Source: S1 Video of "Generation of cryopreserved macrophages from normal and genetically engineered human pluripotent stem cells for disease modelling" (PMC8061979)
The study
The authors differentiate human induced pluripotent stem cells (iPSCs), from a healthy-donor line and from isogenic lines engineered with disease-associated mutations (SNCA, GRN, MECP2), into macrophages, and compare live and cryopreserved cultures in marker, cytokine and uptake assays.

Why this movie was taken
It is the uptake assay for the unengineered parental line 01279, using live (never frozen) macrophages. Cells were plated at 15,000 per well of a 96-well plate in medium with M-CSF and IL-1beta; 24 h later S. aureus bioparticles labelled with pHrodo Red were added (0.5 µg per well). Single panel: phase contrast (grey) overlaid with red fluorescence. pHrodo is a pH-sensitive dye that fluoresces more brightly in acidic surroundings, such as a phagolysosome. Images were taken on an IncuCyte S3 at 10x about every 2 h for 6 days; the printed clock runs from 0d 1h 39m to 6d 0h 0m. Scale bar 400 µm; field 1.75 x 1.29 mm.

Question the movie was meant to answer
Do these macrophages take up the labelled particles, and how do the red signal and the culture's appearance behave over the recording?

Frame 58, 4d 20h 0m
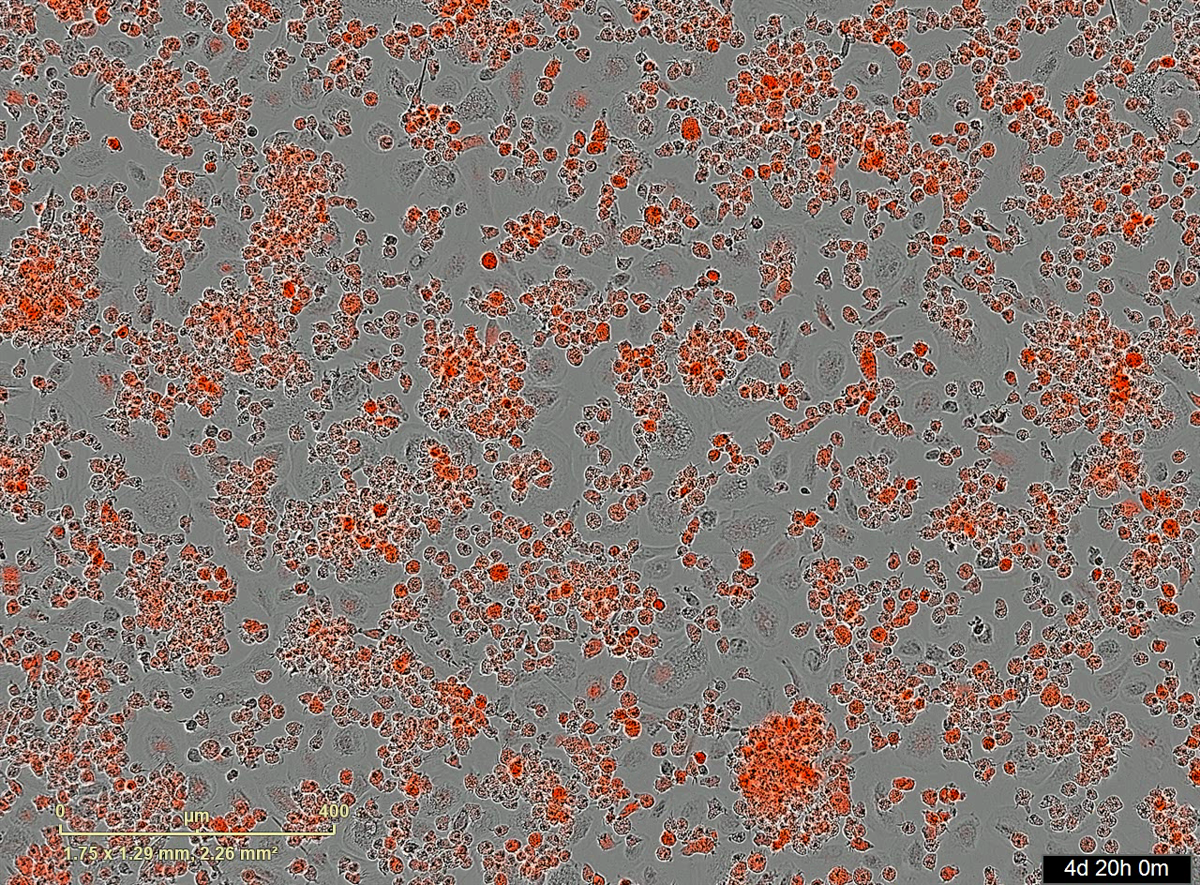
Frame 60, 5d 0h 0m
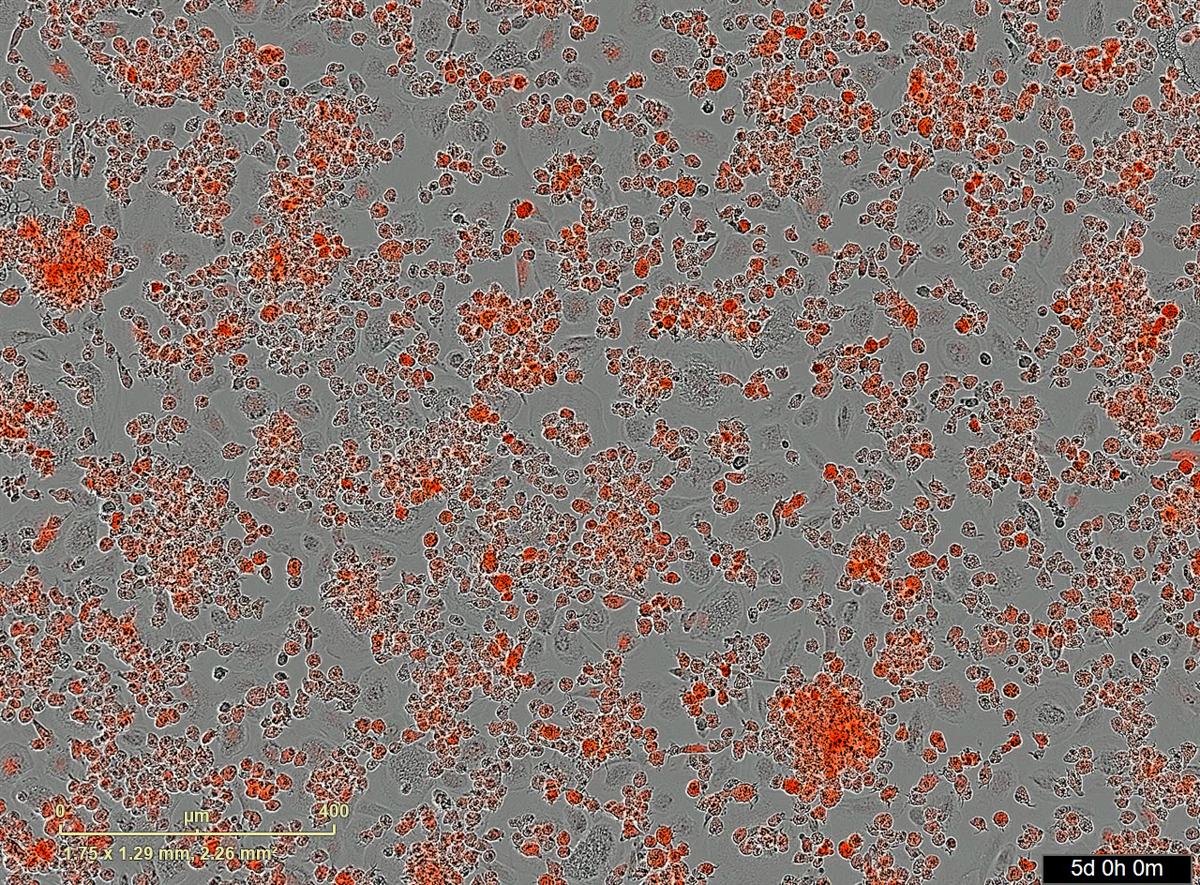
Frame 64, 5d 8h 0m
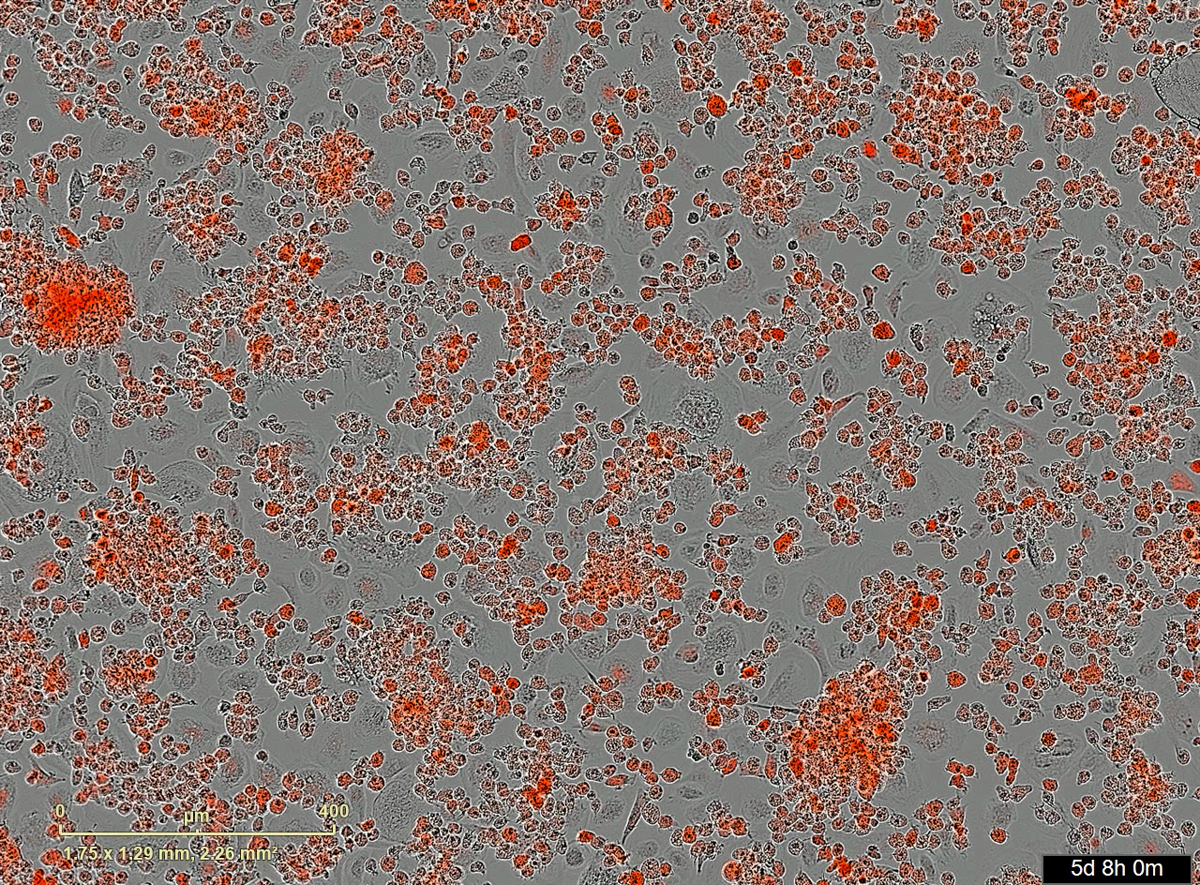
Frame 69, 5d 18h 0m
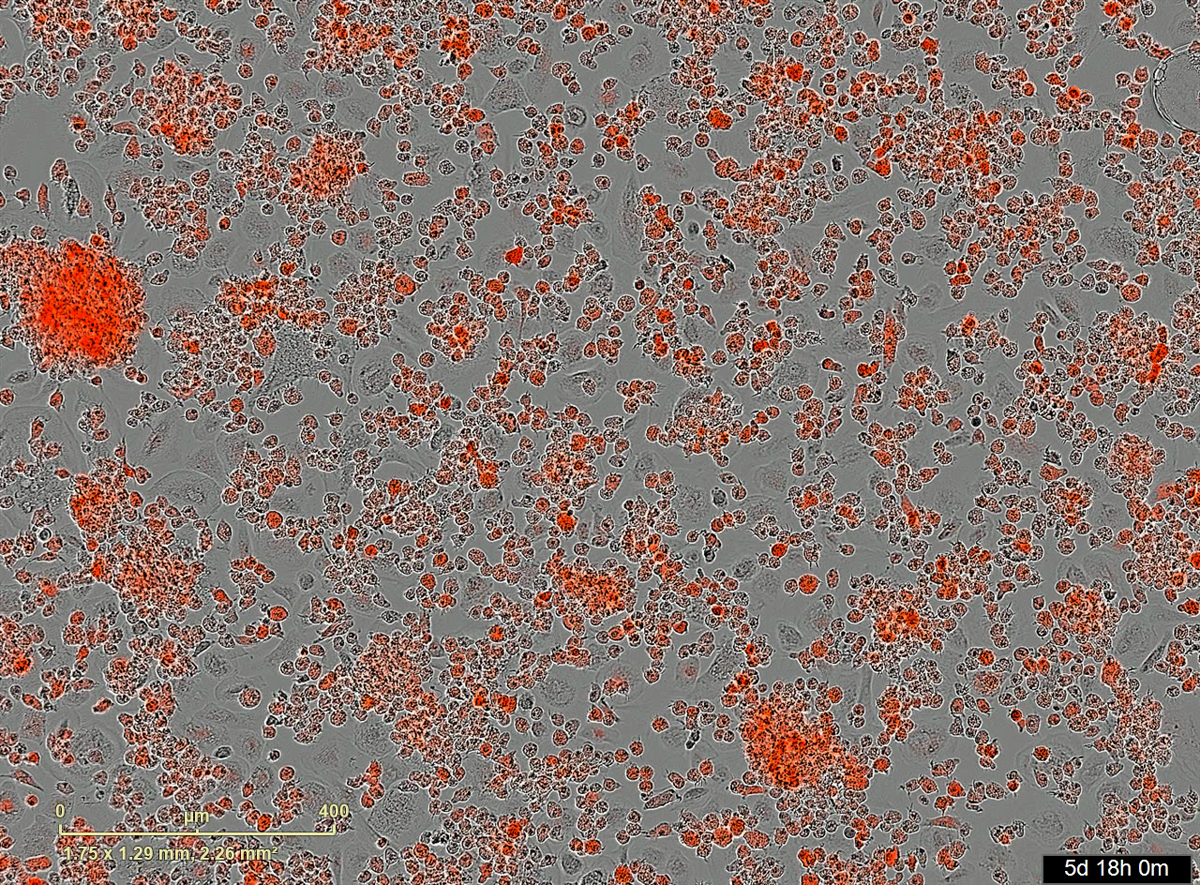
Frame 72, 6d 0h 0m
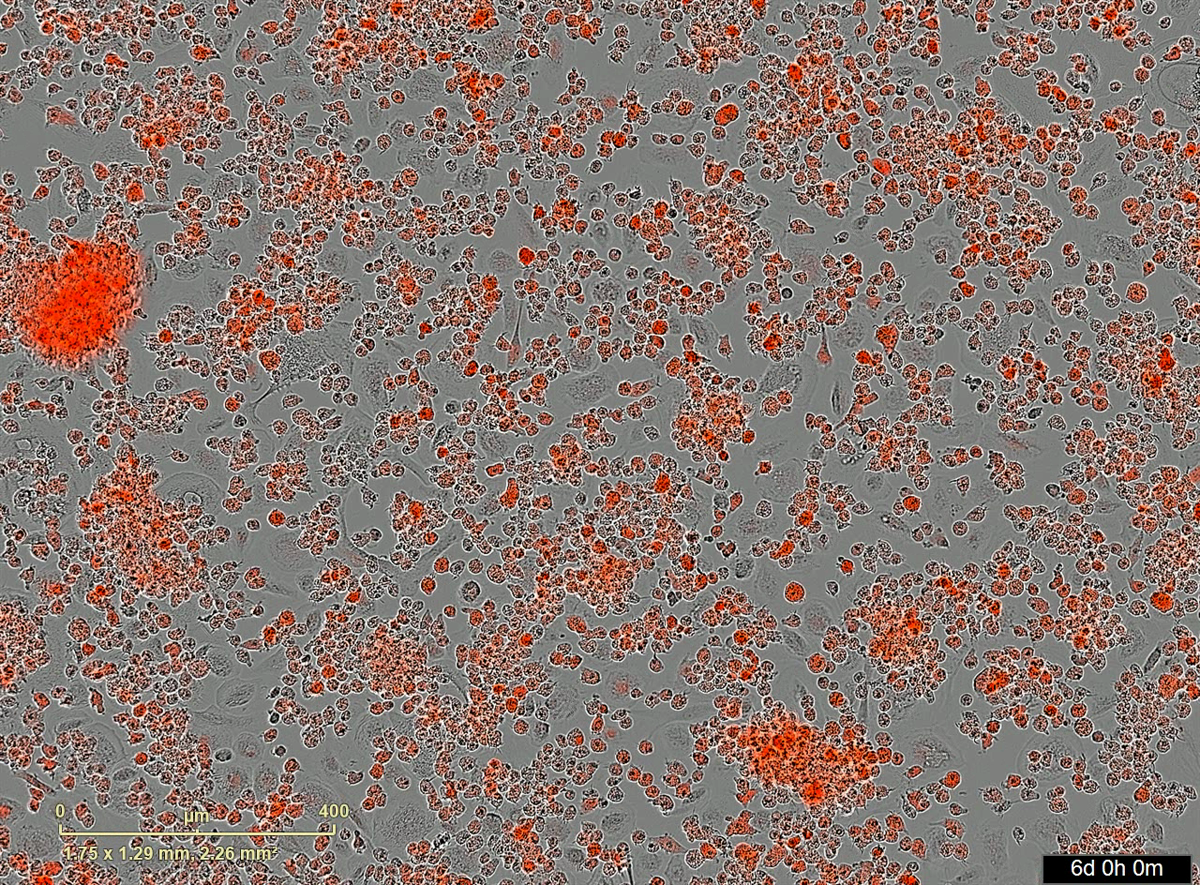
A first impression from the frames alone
One mound stops cycling and grows into a single, intensely labelled, domed body. Frames: other mounds loosen or split. This one rounds up, its strong pHrodo spreads from a small core to nearly the whole body by 5d 18h, and by day 6 the core is almost uniform with a blurred margin while plastic nearby clears. Inference: past some size, recruitment may outpace release and give a stable three-dimensional spheroid, perhaps a granuloma-like response to persistent bacterial material. Stacking explains much of the brightness. Selective recruitment of heavily loaded cells, crowded-core acidity, or dying cells whose label is re-eaten could add to it.

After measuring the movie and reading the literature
One macrophage pile keeps growing on day 6
In a crowded dish of human macrophages fed dye-labelled bacterial particles, one of the three largest piles of cells grew with almost no setback over the last day into a thick, bright dome, probably because more cells joined and stacked up, though the cause was not tested.

What cannot be settled comes first: why the mound grew. There is no z-stack, viability or pH-insensitive dye, or particle-free movie, and the overlay is partly saturated.

Macrophages in this well gather into mounds that wax and wane. Three passed 12,000 µm² between frames 40 and 72. One reached 14,000 at frame 52 and had dropped out of the four largest by frame 54. One fell from 17,100 to 8,100 and returned to 16,500. One, at the left edge, grew almost without setback. Its dense red area went from about 8,000 µm² at frame 58 to 27,500 at frame 72; mean red rose from 83 to 139, and its share of the measured red from 1.7 to 9.0%. Area more than doubled between frames 63 and 69, when the dense contour narrowly cleared the edge, so sliding into view is not the whole story, though cropping and a field jump distort the curve up to frame 60. The same site had waned from 7,800 to 1,500 µm² between frames 28 and 40, so it 'stops cycling' only for the last day. The last file frame is a repeat; nothing shows stability beyond day 6. Clearing around it was a passing dip.

The simplest account is crowding and stacking. Cell cover in the field rises from 0.42 to 0.69, a neighbouring lobe appears to merge at frames 64-69 (one event), and the rim blurs as if rising out of focus. Cells outside stay equally bright; the core is about four times a median cell, so a few layers would do. One result does not fit simple redistribution: red outside the mound did not fall (1.76 to 1.81 x10^7). Cells from beyond the edge, more cells, or brightening inside the mound must add to it. Sorting of loaded cells, acidity and re-eaten label remain open.

None of five other opened movies has such a mound, but all are much sparser, so neither crowding nor particles is tested as the trigger.

Fig 5 and S4 Fig report whole-image red only, and the text passages found mention no mounds. Human macrophages clustering unprompted is known (PMC7617514), as are clusters induced by mycobacteria (PMC6958389) and fibres (PMC3120675). What remains is one edge-cut example of a known kind, and a caution that one pile can carry about 9% of a field's red.

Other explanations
1) Selective recruitment of heavily loaded cells: bright tail outside not depleted (p99 127 to 129), but the mound is only 9% of red, so a weak effect is not excluded; 0.15 as a contributor. 2) Granuloma-like response needing bacterial material: no particle-free images; 0 of 5 opened particle-fed wells has such a mound, but they are sparse; 0.1. 3) Acidic or hypoxic core, or dying cells whose label is re-eaten: not testable; consistent with outside red not falling; 0.15 as a contributor. 4) Focus, display, edge or stage artefact as the whole cause: dense area 11,948 to 25,827 µm² between f63 and f69 while clear of the edge speaks against it; 0.05. 5) Size threshold for stability: one mound followed for about a day; M2 halved after 17,141 µm² and then recovered; cannot tell.

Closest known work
Nearest: PMC7617514 (opened, passages): human monocyte-derived macrophages in GM-CSF spontaneously form compact aggregates after day 3, more and bigger from sarcoidosis patients than controls. Same: human macrophages clustering without lymphocytes. Different: cell source, cytokine, no bacterial cargo. PMC6958389 (opened, passages): bovine macrophages cluster over ten days with live M. paratuberculosis. PMC3120675 (opened, passages): asbestos and nanotubes, not carbon black, give stable mouse macrophage aggregates in 3D culture. PMC5012892 (opened, passages): IncuCyte pHrodo assay; uptake depends on cell density and particle number; no mounds in returned passages. PMC5319838 and PMC4509513 (search openings only): re-uptake of dead infected macrophages. Left as new: only a time course of one such mound in a pHrodo-fed iPSC macrophage well.

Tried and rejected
Artefact as whole cause (f63-69 growth clear of the edge). First phase correlation was captured by the burnt-in overlay and redone without it. A six-movie drift run returned nothing. M2 areas in a check were clipped at row 760 and are not used; a check is. Brightening of all cells (flat outside). Lasting local clearing (ring cover recovers). Depletion of bright cells or of total red outside (not seen). Five sparse wells as evidence on particle dependence. The first draft's wording that other piles disperse was dropped: only 1 of the 2 did.

